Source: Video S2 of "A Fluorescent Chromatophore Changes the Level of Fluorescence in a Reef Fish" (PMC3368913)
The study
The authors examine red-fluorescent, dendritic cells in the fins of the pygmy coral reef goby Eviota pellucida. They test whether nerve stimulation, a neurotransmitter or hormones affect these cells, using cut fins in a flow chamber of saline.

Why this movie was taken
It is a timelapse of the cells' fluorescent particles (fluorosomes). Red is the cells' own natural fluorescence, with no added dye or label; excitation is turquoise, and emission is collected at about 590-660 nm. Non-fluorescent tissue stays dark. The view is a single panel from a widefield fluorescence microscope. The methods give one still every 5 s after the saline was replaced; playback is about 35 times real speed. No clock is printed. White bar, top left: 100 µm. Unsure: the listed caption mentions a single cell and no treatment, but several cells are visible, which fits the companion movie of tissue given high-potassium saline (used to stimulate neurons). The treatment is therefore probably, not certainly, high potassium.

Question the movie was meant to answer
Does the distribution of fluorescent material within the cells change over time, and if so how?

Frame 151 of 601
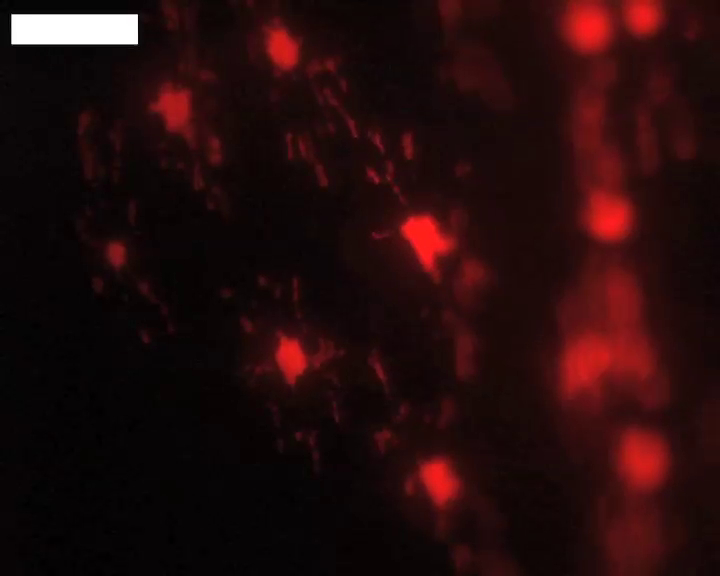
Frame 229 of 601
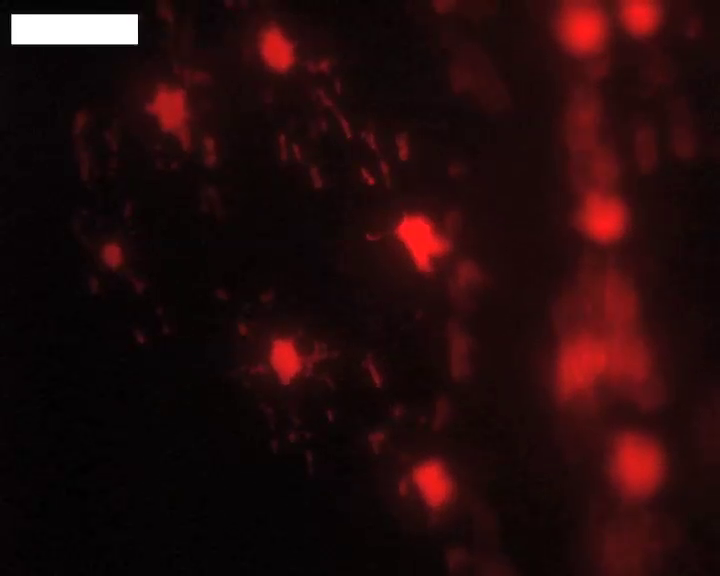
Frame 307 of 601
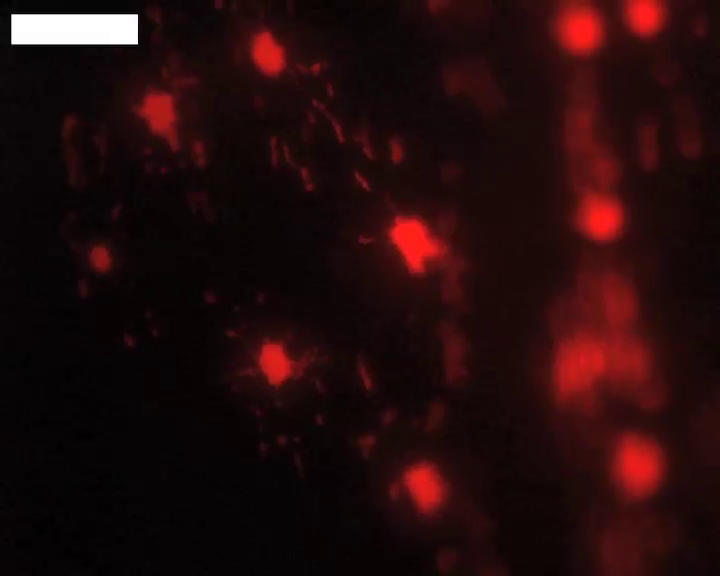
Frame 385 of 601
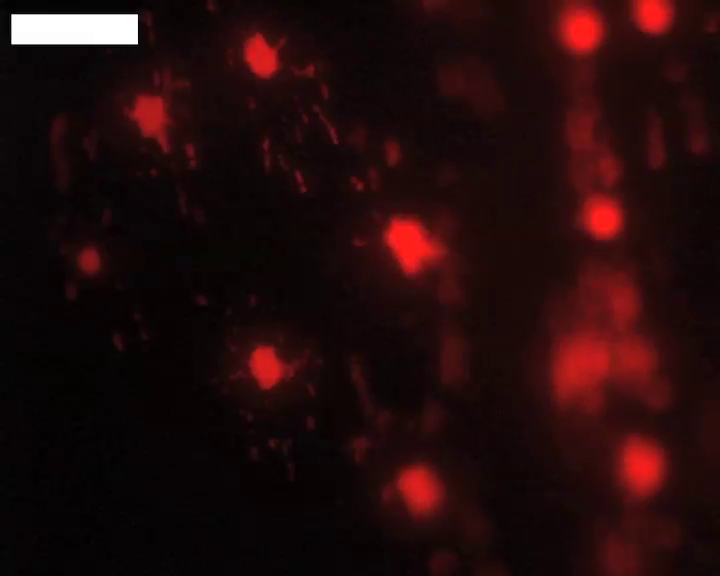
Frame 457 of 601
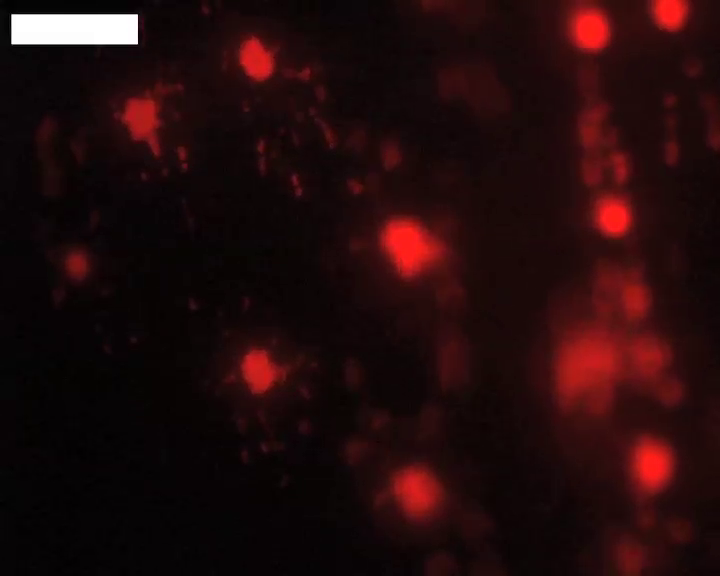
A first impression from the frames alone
Fluorosome batches start inward at very different times but travel at similar speeds. Seen: after the bulk clearing, single batches leave clusters that had been parked for most of the movie and run inward at roughly 4-10 µm per still, a pace similar to earlier runs; a few are slower. One run toward the uppermost cell only starts after about frame 521. Known: in other fish chromatophores a global fall in cAMP usually draws in most granules together. Inference: the limiting step is release or motor engagement of a whole cluster, not motor speed. This would give the arbour stochastic, branch-by-branch emptying. Slow diffusion of transmitter to distal branches is less likely to explain late starts, because neighbouring clusters at similar distances behave differently.

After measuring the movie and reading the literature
Parked pigment clusters set off inward at different times
In two red-fluorescent skin cells of a goby fin, about 18 groups of pigment particles ran to the cell centre at moments scattered over most of the recording, after waiting in the cell's arms while some neighbours at a similar distance stayed put.

The tests that would settle the cause could not be made: there is no nerve, track or cAMP marker, no stable-focus recording, and no waiting-time fit because late blur hides endings. Video S1 did not add clear support. What follows concerns two cells in one movie.

In those two cells the first reader's timing observation holds. With each cell centred on itself, clusters in the arms appear as flat bands and inward batches as steep streaks. Strict detection gave 26 inward fits and one outward. An automatic merge gives 18 runs, perhaps 16 if two are duplicates; 10 start at or after still 25, 7 at or after still 50 and 3 at or after still 80. This replaces my earlier count of 22. In the round cell, clusters 58-75 µm out left at stills 25 and 36, and one not at all. Start time showed no link to straight-line distance (rho 0.27, p=0.27), although 18 runs are few. Before 8 of 9 releases, creep was under 0.1 µm per still, but a few other batches do creep for a long time.

Two parts of the claim are weaker. Speeds range from 2.4 to 10.3 µm per still and fall with start time by rank (rho -0.55, p=0.02), while early and late medians (6.0 and 4.0) do not differ by permutation (p=0.15). So speed is neither constant nor clearly declining. And clusters do not always leave whole: two left 2-5% behind, while 3 of 7 events viewed still by still show splitting or budding. I withdraw my stronger packet claim, because at one round-cell site the streaks were outer cargo passing a junction.

Focus fades late and the codec refreshes every 20 stills. Neither makes directed runs, and 15 of 18 start before still 80, but late brightness cannot be trusted.

The best reading is run-and-wait transport (about 60%). A hold-up at narrow points or junctions (25%) and local nerve signalling (15%) are live rivals. Motor engagement and true randomness are inference. In Video S1, neighbouring losses were no more or less similar in time than a shuffle (24 against 21 stills, 45 pairs), which fits independence but at low power.

The paper gives speed and total time and pictures leftover particles, but not their timing. The nearest paper opened follows late single melanosomes in zebrafish. What remains new is modest: staggered, minute-scale departures of clusters in a fluorescent chromatophore.

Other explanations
1. Physical hold-up at narrow points or branch junctions, about 25%. For: in the round cell, successive batches from outer clusters pass through one junction where another cluster stays parked; some batches stop again partway. Against: two clusters left almost completely in one go. It cannot be separated from motor engagement.
2. Local nerve signal differing by branch or waning, about 15% (may combine with the above). For: K+ acts through nerves in the paper; later runs tend to be slower. Against: neighbours at similar radius differ, although nerve endings are unmapped. Not excluded.
3. Slow diffusion of agent, about 5%. No link of start to straight-line distance, but n=18 is weak and distance from a nerve is unknown.
4. Focus or tissue drift, under 5% for the runs: motion is relative to the cell's own centre, and most runs precede the main focus loss at still ~75-80 (15 of 18 start before still 80). It does spoil late intensities.
5. Codec refresh every 20 stills, under 5%: it steps faint bands, but runs move between refreshes.
6. Cargo of a neighbouring cell: real between the upper and bright cells; the strict inward set limits but does not remove it.

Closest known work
Nearest: PMC6433852 (opened), zebrafish melanophores after epinephrine. Same: single melanosomes still running inward after tens of seconds, when nearly all others have aggregated. Differs: black pigment, sub-second runs, no waiting times or clusters.
PMC3431353 (opened): model in which attachment and detachment rates explain aggregation versus dispersion in Xenopus melanosomes. Same: engagement as control. Differs: single granules, 20 s simulations.
PMC3898096 (opened): K+ aggregation of melanosomes in 2-6 min in a triplefin iris; no batch timing in passages read.
PMC1657052 (opened): Kir7.1 and whole-cell melanosome responses.
PMC10662051 (abstract only): purified motors give runs, pauses and reversals.
Left as new: minute-scale, cluster-level staggered starts in a fluorescent chromatophore, in two cells of one movie.

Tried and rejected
Withdrawn: my first count of 22 runs, and the claim that two clusters kept 86-105% of their light after sending out packets. At the round cell's 80-100° site, still-by-still views show cargo from neighbouring clusters passing a junction, not that cluster discharging; for upper 80-95° a bud is visible at stills 83-88.
Rejected: free spot tracker with many outward tracks from neighbours; loose line detector; six-cell affine registration with up to 6 px late error. The first Video S1 shuffle (23.5 v 11) was faulty and is replaced by 24 v 21, not different.
Negative or contrary results: speed falls with start time by rank correlation; early/late speed medians do not differ; Video S1 timing shows nothing beyond shuffle; one cluster drifted outward before release; some batches creep.

